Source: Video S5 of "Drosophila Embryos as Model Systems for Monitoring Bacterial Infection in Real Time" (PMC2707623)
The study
The authors inject bacteria, or a purified bacterial protein toxin (Mcf1, from the insect pathogen Photorhabdus), into living Drosophila embryos and film the embryonic hemocytes, which are macrophage-like cells, by confocal time-lapse microscopy.

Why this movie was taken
It is the protein-injection control for the purified toxin experiments. A stage 15 embryo, otherwise wild type, was injected at its anterior with heat-inactivated BSA at 0.2 mg/ml, the same concentration as used for the toxin. No bacteria or toxin were injected. The hemocytes express GFP-moesin (green), which marks actin and so shows the cell body and actin-rich protrusions; other cells are unlabelled and appear black. Single panel, one colour, 16 frames. The methods give a 63x objective, four optical slices per time point and 120 s between time points for time-lapse movies in general; the interval, total duration and time since injection are not stated for this movie. There is no printed clock or scale bar.

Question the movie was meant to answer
What do the shape, protrusions and movement of hemocytes look like over time after injection of this control protein?

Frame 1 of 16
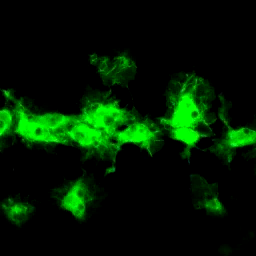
These are embryonic hemocytes, the macrophages of the fly embryo, which crawl through the narrow space between epidermis and internal organs, engulfing dying cells and laying down matrix. In other work, hemocytes form a single line along the ventral midline by the end of stage 13 and then migrate sideways to the edges of the nerve cord (PMC2830251); motility needs Rac, while loss of midline attractants and mutual repulsion on contact probably shape the spreading (PMC4194352). The crowded row here is probably that midline, a little late for a stage 15 embryo, with a few cells already lying to either side of it.

The cells appear healthy and actively spread. GFP-moesin, bound to actin, outlines thin ruffled lamellae around bright, thick cell bodies, and the large cell beside the row fans out a lamella ribbed with straight actin bundles. Fine spikes and a thin process ending in a small swelling reach into the unlabelled tissue. One flank cell has a wide sheet on one side and its body at the other, a polarity that suggests migration, though a single frame cannot show it. Round dark spaces in several bodies are probably nuclei or phagocytic vacuoles holding engulfed corpses.

The control asks whether injection and a foreign but inert protein alone disturb this behaviour. If not, lamellae should keep remodelling and cells keep moving; any freezing or rounding after Mcf1 could then be attributed to the toxin.

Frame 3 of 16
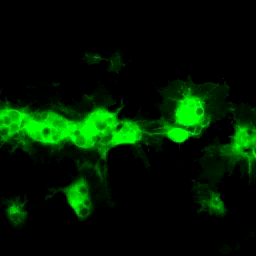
The hemocytes are rebuilding their protrusions quickly while their bodies mostly stay put, so actin turnover continues after the BSA injection. The large cell beside the row has replaced its rib-like bundles with a broad, faint lamella around a rounder body, probably by disassembling bundles as branched actin pushed out a flatter sheet.

The small cell beneath it has shifted slightly toward the row, and straight actin fibres now span the gap to the end cell. In other work, colliding hemocytes align their cytoskeletons like this before repelling each other; separation here would support that. A row cell has also sent a long process past the nearby flank cell, which itself extended an arm toward its neighbour and then partly withdrew it.

The polarised flank cell has reduced its sheet without advancing, so migration is not yet supported. Several bodies hold multiple round dark spaces, favouring phagocytic vacuoles for most of them. The faint cell on the opposite flank has thinned to fragments, through retraction or leaving the imaged depth.

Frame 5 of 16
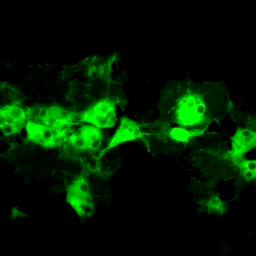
The crowded row is loosening into individual hemocytes, arranged roughly as two files that extend lamellae away from each other. A gap opens first beside the end cell, then dark clefts appear between the files as thin sheets reach farther out on both sides. Mutual repulsion with outward Rac-driven spreading, as in the lateral migration known from other work, would produce this. A small focus change could sharpen the clefts too, but the earlier gap and growing sheets favour real rearrangement.

The end cell has become a wedge with a drawn-out tail, suggesting tension between its attachments. That tail leads into the long process described earlier, which may therefore belong to this cell; the process has shortened into a web of actin strands near the flank cell. Fibres toward the small cell persist without separation, so repulsion there remains unproven.

Vacuole-like spaces persist in the separating bodies, and nothing suggests rounding or arrest after BSA.

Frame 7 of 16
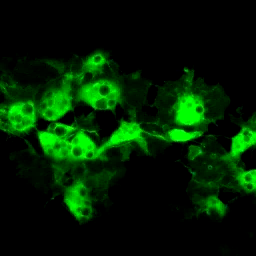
The row now splits into two files as hemocytes move their whole bodies apart, the clearest migration so far. The upper cell nearest the end cell travels more than half a body length outward, mostly in the second half of the interval, carrying its vacuole-like spaces along. Its neighbour elongates and shifts the same way, the lower file moves modestly in the opposite direction, and thin strands cross the gap. Outward Rac-driven lamellae with rear detachment would explain this, probably with contact repulsion. Since the large cell's body stays put and the outermost row cell moves along the row instead, tissue drift or a focus change alone does not fit.

A small vacuolated body is exposed between the files. Beyond the upper file, a diffuse actin web becomes a compact body with one dark space, either gathering up or entering the imaged depth.

The end cell's tail now meets the lower file, and its fibres toward the small cell converge as that cell becomes spindle-shaped, consistent with tension but not yet repulsion. Motility clearly persists after BSA.

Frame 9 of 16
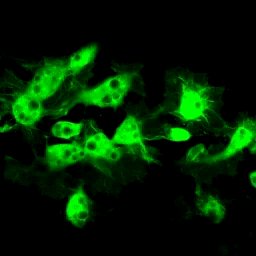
The upper file keeps spreading outward, led now by the vacuole-rich cell's neighbour, which moves about half a body length and elongates against the outermost cell. The vacuole-rich cell itself barely advances; it first draws out a long rear tail, then thickens it into a tapered base, probably as actomyosin contracts behind a leading lamella. The compact body beyond stretches into a spindle and then shortens, so it behaves as a motile cell, although it also brightens and may be moving into the imaged depth. A gap opens between these cells and is partly refilled by thin sheets within one frame step, so protrusion is much faster than body movement.

The end cell loses its tail to the lower file and becomes triangular. Its fibres to the small cell dwindle to a strand or two as that cell compacts; without clear separation, this is release of tension, not proven repulsion.

The large cell draws its lamella in, then re-spreads it with radial actin bundles, so its ribbed state is reversible. Past it, a hemocyte extends an arm beside a moesin-rimmed oval that has formed over its own lamella, possibly an early phagocytic cup or only a ruffle. The cell flanking the lower file rounds as its surrounding sheet recedes, but continued remodelling elsewhere argues against general toxicity from BSA.

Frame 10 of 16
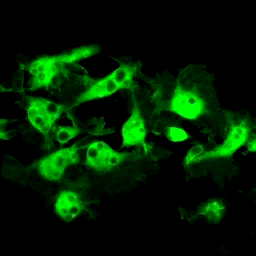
The hemocytes now disperse within each file as well as between files, so spreading has become cell-by-cell separation. In the upper file, the outermost cell shifts mainly along the row and slightly inward while its elongated neighbour contracts and moves outward, opening a cleft crossed by only a few strands; the compact body beyond stretches into a spindle against that neighbour. The lower-file cells part and move farther out over their shared lamella. Opposed movements of adjacent cells fit contact repulsion better than drift. No collision-and-recoil sequence is resolved, but in other work lamellar contact leads to separation within a few minutes (PMC4398973), so such a sequence could fall between frames.

The end cell detaches from the lower file and draws a narrow process toward the vacuole-rich cell, which has itself elongated. Its strand to the small cell is largely gone, yet the gap has narrowed slightly rather than widened, which weakens repulsion for that pair.

The large cell again swaps radial bundles for a broad, smooth lamella, showing repeated switching of actin architecture. The rounded flank cell shifts sideways and puts out fresh spikes, so its rounding was not arrest.

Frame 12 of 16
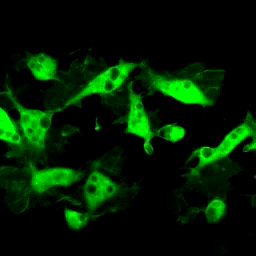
The hemocytes keep dispersing, and the space between the files becomes largely cell-free. Both lower-file cells move outward, the inner one by about a body length, over lamellae that now bear curved actin fibres. The inner cell closes on the rounded flank cell, which moves away and appears smaller; contact repulsion or displacement could explain this, as could partial exit from the imaged depth. Between the files, the small vacuolated body and a neighbouring actin sheet fade to remnants, probably by retraction or leaving focus. The spindle-shaped body of the upper file also fades from view, leaving its neighbour rounded and alone, while another hemocyte enters the field and abuts the outermost cell.

The large cell, previously stationary, stretches and shifts outward behind a lamella regaining straight bundles, so its earlier immobility was a pause. The end cell lengthens and exposes vacuoles while the small cell reconnects to it, further weakening repulsion there.

The hemocyte past the large one closes on the moesin-rimmed oval that its arm already lay beside. The oval's rim first brightens around a dimmer centre against the cell, then becomes a round dark space set into the cell's flank. This order favours phagocytic uptake of something unlabelled over an existing vacuole coming into view, though nothing marks the contents. Neither movement nor remodelling is arrested after BSA.

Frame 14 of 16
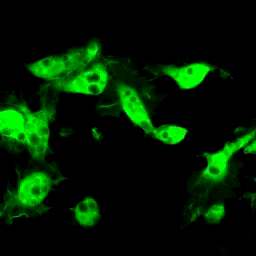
The hemocytes have switched from dispersing to mixed behaviour, with some pairs drawing together, so contact here does not always drive cells apart. The vacuole-rich cell releases its long tail and shortens toward the outer cell beside it; moesin-rich strands first bridge the pair, then their bodies align closely. A second body reappears at the outer cell's far end, probably the spindle that had faded from view, so the outer side looks like one long cell but probably holds two. The outermost cell and the newcomer beside it likewise stay pressed together. This is probably lamellar overlap and adhesion, and separation may yet follow.

The large cell collapses its bundle-ribbed lamella and compacts while moving outward, leaving thin processes at both ends, as rear contraction and de-adhesion would produce. The end cell loses its small terminal bud and joins the small cell, whose open, moesin-rimmed side fills in around a dark space. That could be phagocytic cup closure or simple refilling.

The cell past the large one shifts its body around and beyond the round space, now well inside it, consistent with completed uptake. The inner lower-file cell rounds up and moves farther outward as the flank cell disappears, probably out of the imaged depth. Continuing movement elsewhere argues against general arrest.

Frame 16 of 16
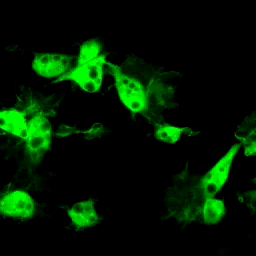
The hemocytes stay motile to the end, making and breaking contacts rather than settling. The end cell pulls its body away from the small cell by about a third of its own length and fans out a lamella, soon ribbed with actin bundles, while the small cell sends a ruffled process away from their contact. The body movement and that process suggest repulsion, but the end cell's lamella spreads to its side and partly toward the small cell, thin strands still link the pair, and a stalk ties the end cell to the vacuole-rich cell. Repulsion, which in other work brings new protrusions away from the partner (PMC4398973), therefore remains unproven.

The outer cell beside the vacuole-rich one and the returned compact body separate clearly into two cells; the compact one presses flat against the vacuole-rich cell, consistent with lasting adhesion.

The cell past the large one draws its long arm into a tapered tail, as rear contraction would produce, and carries its vacuole forward beside a spreading lamella until it touches the polarised flank cell. The inner lower-file cell regains spikes, so its rounding was reversible. Between the former files, the faint remnants brighten and become joined by a thin strand, so some of their earlier fading was probably a change of depth.

The large cell shrinks to a fragment and vanishes, probably by leaving the imaged depth, although detachment or death cannot be excluded. Overall, the hemocytes show no general rounding or arrest after BSA.

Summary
Embryonic hemocytes crawl by pushing out actin-rich lamellae, pulling on their contacts and retracting their rears. Spacing between them probably comes from contact repulsion, known from other work (PMC4398973). In frame 1 they form a crowded row, probably the ventral midline, with spread lamellae and flanking cells. By frame 3 protrusions have been rebuilt while most bodies stay put. By frame 5 the row loosens into two files, and in frames 6–9 the upper file moves outward. In frames 9–12 cells also separate within files, the lower file moves outward, and the space between becomes largely cell-free. Across frames 7–12 one cell appears to enclose a moesin-rimmed oval. In frames 13–16 behaviour is mixed: some cells press together, while the end cell draws its body back from its small neighbour but stays linked to it by thin strands. The large cell disappears, probably from the imaged depth. Vacuole-like spaces persist throughout, many probably holding engulfed corpses. If the general 120 s interval applies, this spans about 30 minutes; the same group's toxin movie, 30 frames in 60 minutes, fits that interval. Time since injection is unknown.

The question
After BSA injection, hemocytes stay spread, polarised and motile, and their shapes change continually. Broad lamellae, spikes, actin bundles and tapered tails form and disappear within one or a few frames (1, 5, 9, 12). Bodies move by about half a length to a length between sampled frames (5–9, 10–12), and motility continues to frame 16. The area the cells cover overlaps by only about 0.37 with that seven frames later, against about 0.85 in the movie of the same dose of Mcf1, where cells keep their shapes and places. Rounding is local and, in the inner lower-file cell, reversible (14–16). The movie answers the question clearly for shape, protrusions and qualitative movement, but partly for speed and duration, because no scale or clock is given. One embryo without an uninjected comparison cannot exclude subtle BSA effects, and the large cell's loss is unexplained.

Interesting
1. The large cell alternates between bundled and smooth lamellae (frames 1, 5, 9, 10, 12). This could reflect shifting balance between bundled and branched actin; in other work Ena remodels these cells' lamellae into fascin-linked bundles (PMC6432709). The switching is clear; the mechanism is a guess. Faster imaging with fascin or Ena and Arp2/3 reporters, plus mutants, would test it.

2. A moesin-rimmed oval appears over the lamella of the cell past the large one (frame 7), an arm extends beside it (8–10), its rim brightens against the body (11), and a round dark space then sits at the flank (12) and inside the body (13–16). This could be corpse uptake. Confidence is moderate: the sequence is continuous, but the contents are unlabelled and a ruffle closing on fluid is possible. Full-depth imaging with corpse and phagosome markers, and draper mutants, would test it.

3. Contacts have different outcomes: the vacuole-rich cell and a returning compact cell press flat together, while the end cell moves its body from the small cell yet spreads a lamella sideways rather than directly away (frames 14–16). Adhesion and repulsion may depend on cell state or crowding. The difference is fairly clear, its cause unknown. Tracking many collisions with microtubule and adhesion markers would test it.

